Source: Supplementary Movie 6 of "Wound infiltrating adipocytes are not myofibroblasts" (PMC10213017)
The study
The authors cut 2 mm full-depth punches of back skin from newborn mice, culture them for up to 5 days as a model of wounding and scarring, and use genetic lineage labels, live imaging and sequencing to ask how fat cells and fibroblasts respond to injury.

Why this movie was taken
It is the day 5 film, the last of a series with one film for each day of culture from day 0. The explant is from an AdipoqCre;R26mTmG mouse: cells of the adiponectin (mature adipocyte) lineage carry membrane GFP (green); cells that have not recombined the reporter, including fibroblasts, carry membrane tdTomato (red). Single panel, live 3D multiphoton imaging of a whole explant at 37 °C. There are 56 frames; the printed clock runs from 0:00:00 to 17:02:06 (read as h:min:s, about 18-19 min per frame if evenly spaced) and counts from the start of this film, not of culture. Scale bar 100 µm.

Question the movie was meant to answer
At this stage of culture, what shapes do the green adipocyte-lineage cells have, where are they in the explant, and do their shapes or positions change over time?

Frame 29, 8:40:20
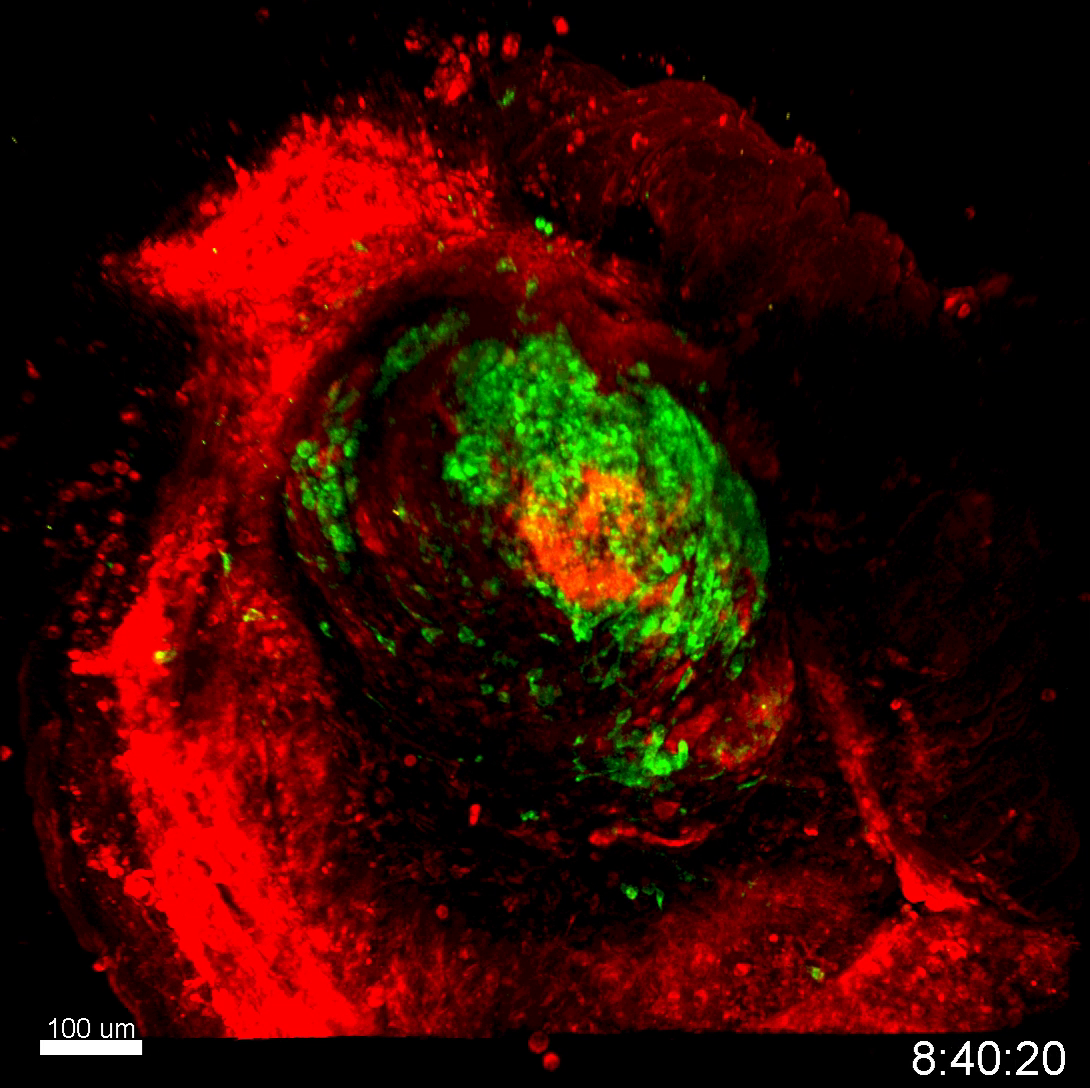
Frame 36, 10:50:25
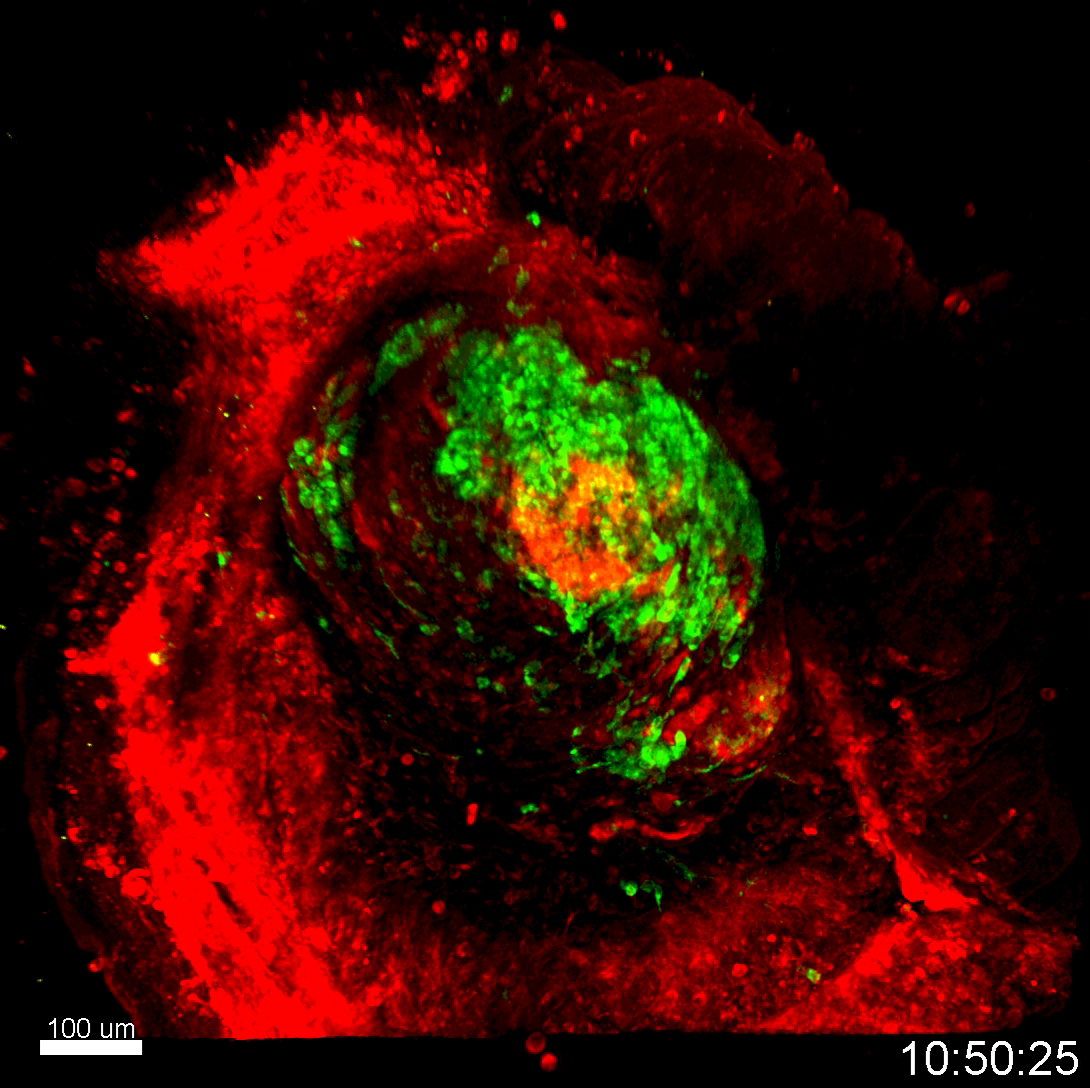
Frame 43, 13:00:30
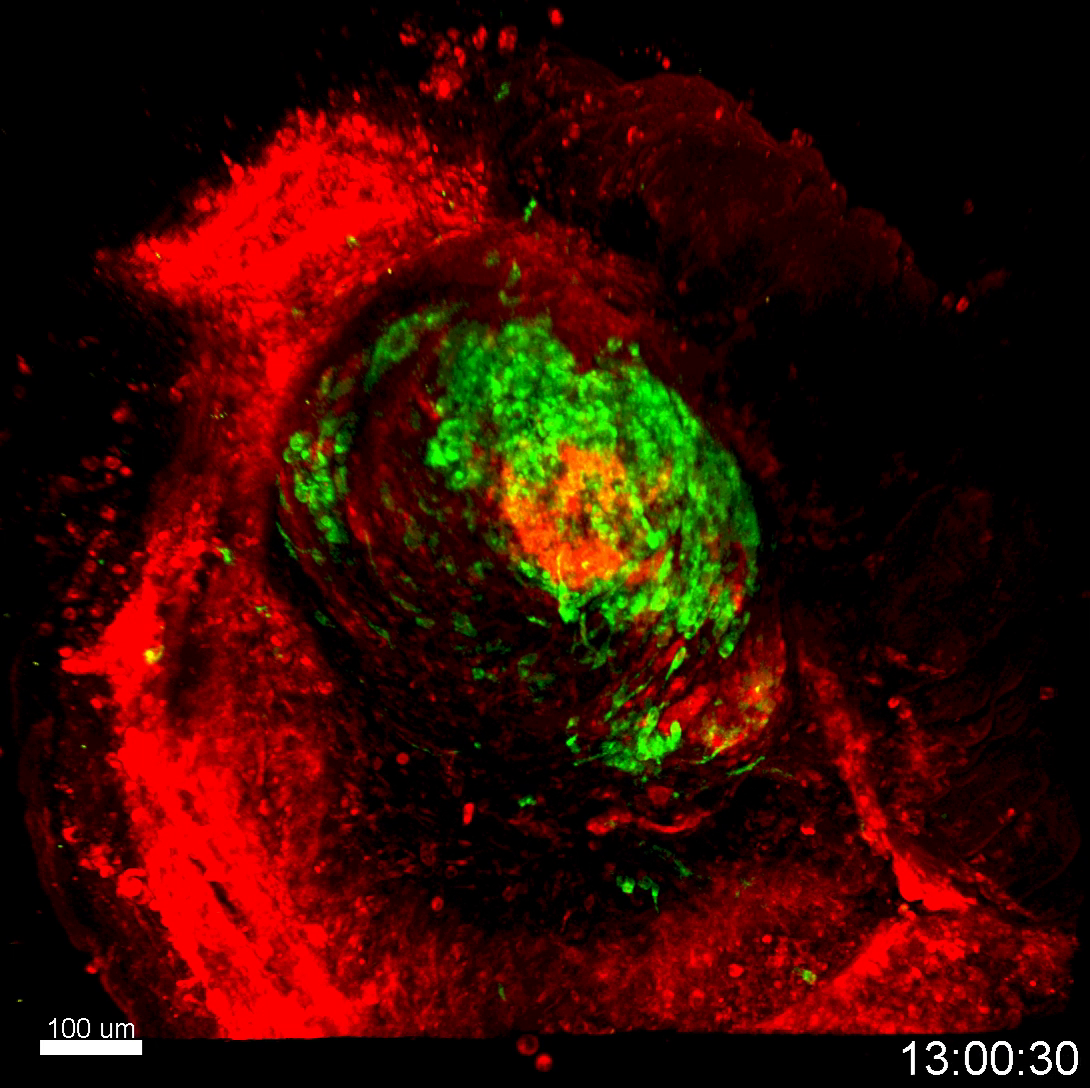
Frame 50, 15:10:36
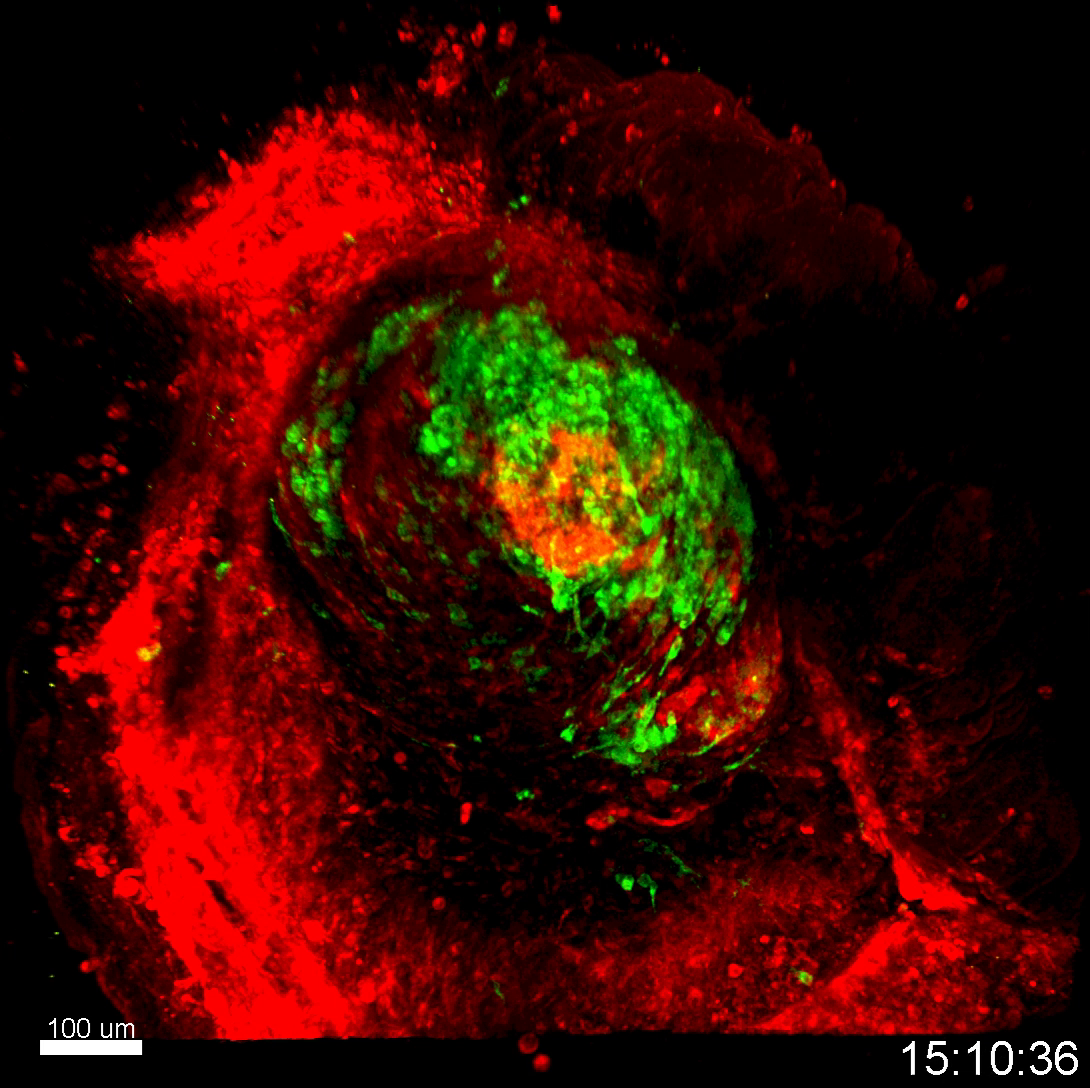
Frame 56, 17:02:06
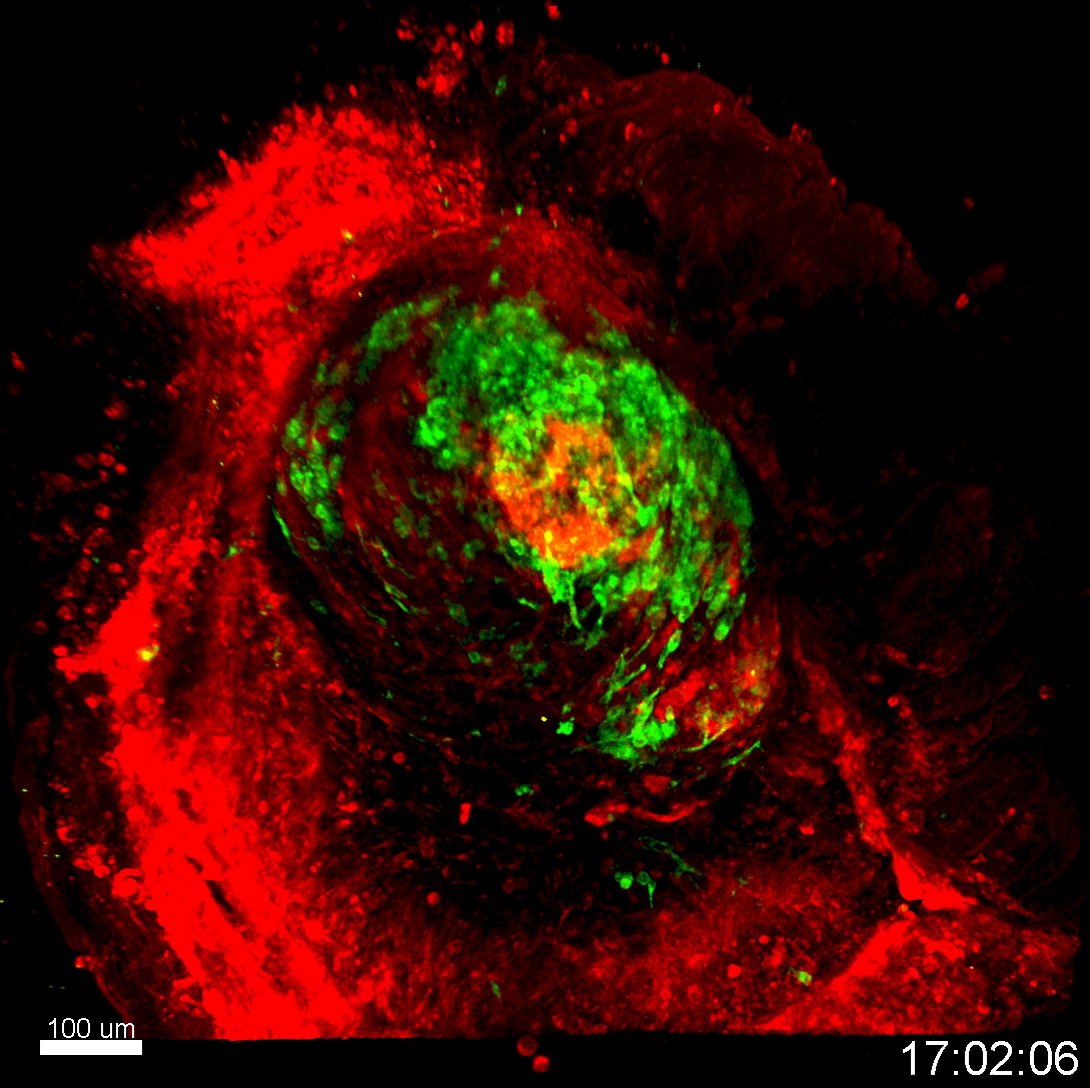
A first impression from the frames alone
Isolated GFP-positive cells outside the mound become stellate. Seen: early in the film this group is a few compact spots. From about 13:00, and clearly by 15:10 to 16:25, thin diverging processes extend from it. It is separate from the crescent and drifts only slowly. The notes do not describe it. Inference: because the bulk flow is weak here, shearing by the mound is a less likely cause, so this may be one of the better candidates for active shape change by adipocyte-lineage cells. Change of depth remains possible.

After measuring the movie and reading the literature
Fat cell's branches fade, then return
In one film, a fat-lineage cell that seems to sprout branches late was already long and forked in the first frame; it fades and reappears together with cells beside it, and the paper itself prints this same group.

The test that would decide this, following these cells in depth, cannot be run: only a rendered view exists. What follows concerns one group in one film.

Below the day 5 mound sit a few adipocyte-lineage cells: a bright round one, a dim round one, a tapered one and a branched one. The first reader saw compact spots that later grew thin processes and suggested active shape change. The late picture is right. The early one is not: the one branched cell is long and forked at frame 1 and still recognisable at frame 10. It breaks up at about frames 14-28 and then returns (750, 211, 34, 193 and 355 pixels at frames 1, 11, 21, 31 and 56).

The round neighbour, with no processes to withdraw, changes in step (rank correlation 0.97 from frame 20). Of 12 nearby red cells, 11 dim at first, 10 are brighter late than in the middle, mostly slightly, and 9 correlate with the branched cell at 0.5 or more. Away from this field only 2 of 14 green tracks do so, so the trend is local rather than a display change. Both of the reader's refuting conditions are largely met. Changing depth or attenuation is the likely reason, but that is inference.

Several measurements go against a purely optical account. Only 2 of 4 other isolated green objects in this lower field clearly recover; mean local red does not; dimming the last frame over-predicts both cells at all three frames tried; frame-to-frame changes do not link the branched cell to the tapered cell's length, and that cell lengthens by about 2-8 µm at similar peak brightness. Some real change is thus about as likely as not. Active protrusion cannot be told from tilt as the group drifts about 45 µm.

The source paper prints this group: the day 5 row of Fig. 2c is the same cells, forked at time zero and branched at 15.10 and 17.02. One oddity is that the panel marked 12.04 is faint whereas the movie at that time is not; I cannot explain it. The text describes filopodia and switching between round and elongated forms. Branched or elongated cells recur in Fig. 4a and Supplementary Figs 2-4 and in all 4 films viewed for days 1-4, while the day 0 film is mostly round or oval. Stellate adiponectin-lineage cells are also known from fat explants (PMC11640804).

Verdict: real cells, mistaken onset, already in the paper's figure; low interest.

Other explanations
(1) Retraction and true re-extension of C. For: end outline differs from start, gain over-predicts the middle frames, and the paper describes back-and-forth shape change. Against: A and most nearby red cells follow the same trend. About 20% as main cause. (2) First-time sprouting from a compact cell, as reported. Against: C forked at frame 1 (1 of 1). About 3%. (3) Tilt or passive turning as the group drifts about 45 µm. For: C's angle changes, B's projected length changes. Untested without z; about 15% as main cause, and overlaps with the depth account. (4) Whole-frame display change or bleaching. Against: 2 of 14 green tracks elsewhere follow C, several are anticorrelated; global green rho only 0.43 from frame 20. About 3%.

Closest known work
Nearest: PMC10213017 (source, opened): prints this very group in Fig. 2c and describes shape switching of the lineage. Left as new: only the note that C was already spread at the start and fades with its neighbours. PMC11640804 (opened): stellate AdipoqCreER-lineage cells with projections increase in epididymal fat explants by days 7-10; same shape and lineage logic, different tissue, no wound. PMC6113741 (opened): Drosophila fat body cells migrate to wounds and form lamellipodia there; different organism. Not opened, abstract only: PMC7442643 (live tracking of adipocyte identity loss), PMC4376729 (dedifferentiation in ceiling culture).

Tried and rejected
First box (y 940-1010) missed the group. Mean red and R95 around the group fall and do not recover, so they spoke against a shared recovery; tracking single red cells showed a mostly small one. Offset subtraction under-predicts C at all three frames and gain over-predicts at all three, so neither model is exact. C extents at frames 20 and 25 come from scattered pixels and were not used. M could not be isolated. An earlier remark that Fig. 2c's faint middle panels follow the movie's dim phase was dropped: the 12.04 panel does not match frame 40. Z-position, lipid and perilipin tests cannot be run here.

